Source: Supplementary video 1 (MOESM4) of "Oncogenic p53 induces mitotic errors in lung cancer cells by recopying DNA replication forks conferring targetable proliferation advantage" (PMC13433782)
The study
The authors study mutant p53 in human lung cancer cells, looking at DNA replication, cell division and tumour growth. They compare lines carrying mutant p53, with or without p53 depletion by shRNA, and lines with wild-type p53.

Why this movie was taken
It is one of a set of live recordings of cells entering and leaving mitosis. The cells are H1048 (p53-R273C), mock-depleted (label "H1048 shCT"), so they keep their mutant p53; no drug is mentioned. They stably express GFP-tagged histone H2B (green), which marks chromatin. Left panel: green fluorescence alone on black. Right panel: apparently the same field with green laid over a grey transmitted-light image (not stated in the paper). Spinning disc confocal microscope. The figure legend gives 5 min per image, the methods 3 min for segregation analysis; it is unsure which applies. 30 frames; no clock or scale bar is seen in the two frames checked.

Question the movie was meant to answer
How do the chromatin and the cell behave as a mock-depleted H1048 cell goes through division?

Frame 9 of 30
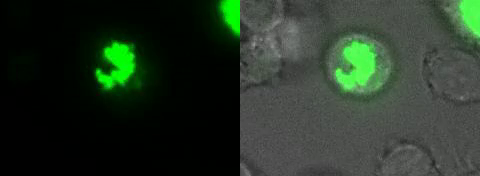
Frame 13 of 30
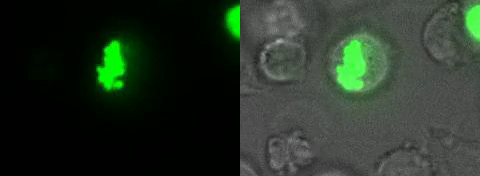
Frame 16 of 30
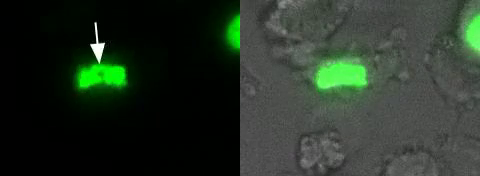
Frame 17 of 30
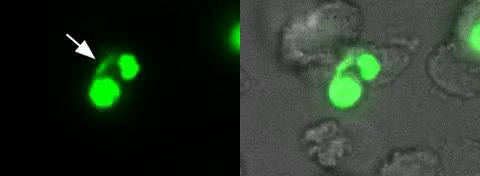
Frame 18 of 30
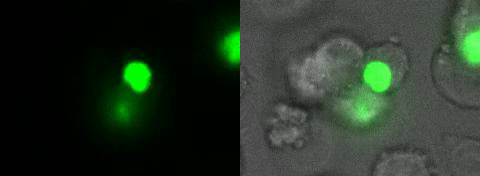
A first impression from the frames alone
The chromatin starts branching while the cell is still round, which argues against spindle elongation as the first cause. In frame 14 the bar is already wider and has a notch at its upper end, while the cell outline remains nearly circular. The K opens in frame 15, when the cell is elongated. Because branching starts before visible elongation, a multipolar or unstable spindle remodelling the plate is at least as plausible as anaphase with linked sets, which the notes preferred. Three-armed plates are typical of tripolar spindles in cancer cells. Passage through one and later pole clustering would favour merotelic attachments and lagging chromatin, linking this step to the frame 17 strand.

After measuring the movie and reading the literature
Plate widens slightly before cell elongates: ordinary anaphase onset
In this one dividing lung cancer cell the chromosome plate broadens a little one frame before the cell lengthens; similar broadening in a still unfurrowed cell was clear in 3 of 6 other divisions that ended in two sets, so it is no evidence for a three-poled spindle, although the poles themselves were never filmed.

What decides between two poles and three, a spindle or centrosome label, is missing from every movie here. What follows rests on chromatin and cell outline in one H1048 shCT cell and six comparison divisions.

The order of events is half right. The cell is round until frame 14 (aspect ratio 1.03-1.06) and elongated in frame 15 (1.35). The bar is slightly broader in frame 14, 2.0-2.8 SD above a four-frame baseline, and clearly open in frame 15, 5.6-7.6 SD. Branching does not start in frame 14: its notch is 4.0-4.5 px deep, when earlier bars already have defects of 6-10 px; frame 15 has three clefts of 9-11 px. So frame 14 shows a slightly thicker plate with a ragged end, and the K opens in the same frame as elongation.

The cause does not follow. In HeLa, shape change begins at anaphase onset and becomes faster only 6-8 min later, and chromatids move poleward even when spindle elongation is blocked. With 3-5 min between images, spreading before visible elongation is compatible with anaphase.

The other movies agree in part. The plate widens clearly one frame before two sets in 3 of 6 divisions: p53-depleted H1048, where the figure is even more broken (solidity 0.686) in a round cell (1.01); H1975 shCT, 31 to 41 px; and one wild-type H460 cell, 16 to 19.5 px. It is weak in one H460 cell and absent in another and in p53-depleted H1975, so it is common but not a rule, and a rocking plate remains a fair account of frame 14 alone. Only the p53-depleted H1048 cell is also branched. Three of three H460 cells pass through K-, Y- or C-shaped prometaphases and still give two sets. The outline is thus neither diagnostic of a tripolar spindle nor confined to mutant p53. The comparison cells lack pole markers too.

In this cell the chromatin becomes two-peaked along the axis of elongation in frame 15, then lengthens, then resolves into two masses with a strand. I infer bipolar anaphase with linked or lagging chromatin, about 75%. The authors arrow this arm, and label somewhat similar linked or block-like stages 'Anaphase' in Figs 5A and 7A.

Pole coalescence with merotelic lagging is established (PMC2719800; PMC6687892), but there it precedes anaphase. I found no spindle data in the source paper. A brief third pole cannot be excluded; nothing here favours it, and nothing is left as new.

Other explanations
1. Frame 14 is a rocking or tilted metaphase plate and anaphase starts between frames 14 and 15. For frame 14 alone about 45%; compatible with the main explanation of frame 15. For: orientation moves between +14 and -21 degrees and width already ranges 24.5-29.2 px in frames 10-13; 2 of 6 other divisions show no widening at all. Against: frame 14 is the widest of frames 10-14 at six of six thresholds.
2. Transient multipolar spindle, later clustered (about 12%). For: three-armed outline; such cells get merotelic attachments and lagging chromosomes (PMC2719800; PMC6687892). Against: in those papers poles cluster before anaphase, whereas this K follows a bar in frames 10-13 and opens as the cell elongates on one axis. K-, Y- or C-shaped chromatin appeared in prometaphase in 3 of 3 H460 wild-type cells that then gave two sets (frames 3, 12, 17), so outline alone is not diagnostic.
3. Multipolar anaphase into three sets: about 1-2%; two masses seen.
4. Saturation or display artefact: unlikely for frame 15 (six of six thresholds), possible contributor in frame 14.

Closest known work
Nearest: PMC2719800 (opened). Multipolar prometaphases coalesce to bipolar before anaphase and leave merotelic lagging chromosomes in colorectal cancer cells. Same: the mechanism the reader proposes. Differs: spindles and kinetochores stained; coalescence precedes anaphase. Nothing is left as new here, since this movie has no spindle marker and one cell.
PMC6687892 (opened): mild replication stress causes transient multipolar spindles; lagging DNA in 31% against 5% with pure bipolar spindles. Same: replication stress linked to lagging. Differs: aphidicolin-treated RPE1 with EB3 marker.
PMC8490981 (opened): HeLa shape change begins at anaphase onset, faster after 6-8 min. Same: the timing at issue. Differs: no segregation error.
PMC1853238 (opened): anaphase A without spindle elongation under Plk1 inhibition. Differs: drug-treated HeLa and PtK2.
PMC12363921 (preprint of the source, opened).
PMC2289843 (not opened, abstract opening only): completed multipolar divisions; this cell gives two masses.

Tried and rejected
Notch depth as evidence of branching in frame 14: equal or deeper defects occur in frames 10-13. Skeleton end counts: 4-8 in frames 10-15, no trend. A general rule that plates widen before separation: rejected, because 2 of 6 other divisions do not. First H1975 shape value at frame 8 included the annotation arrow; redone without it. First outline tracing had an open seam at frames 13-14; redone closed, same ratios. Frame 16 outline and H460/MOESM7 cell outlines were not measured because edges are indistinct; 'unfurrowed' there is by eye. Two more searches gave nothing closer.

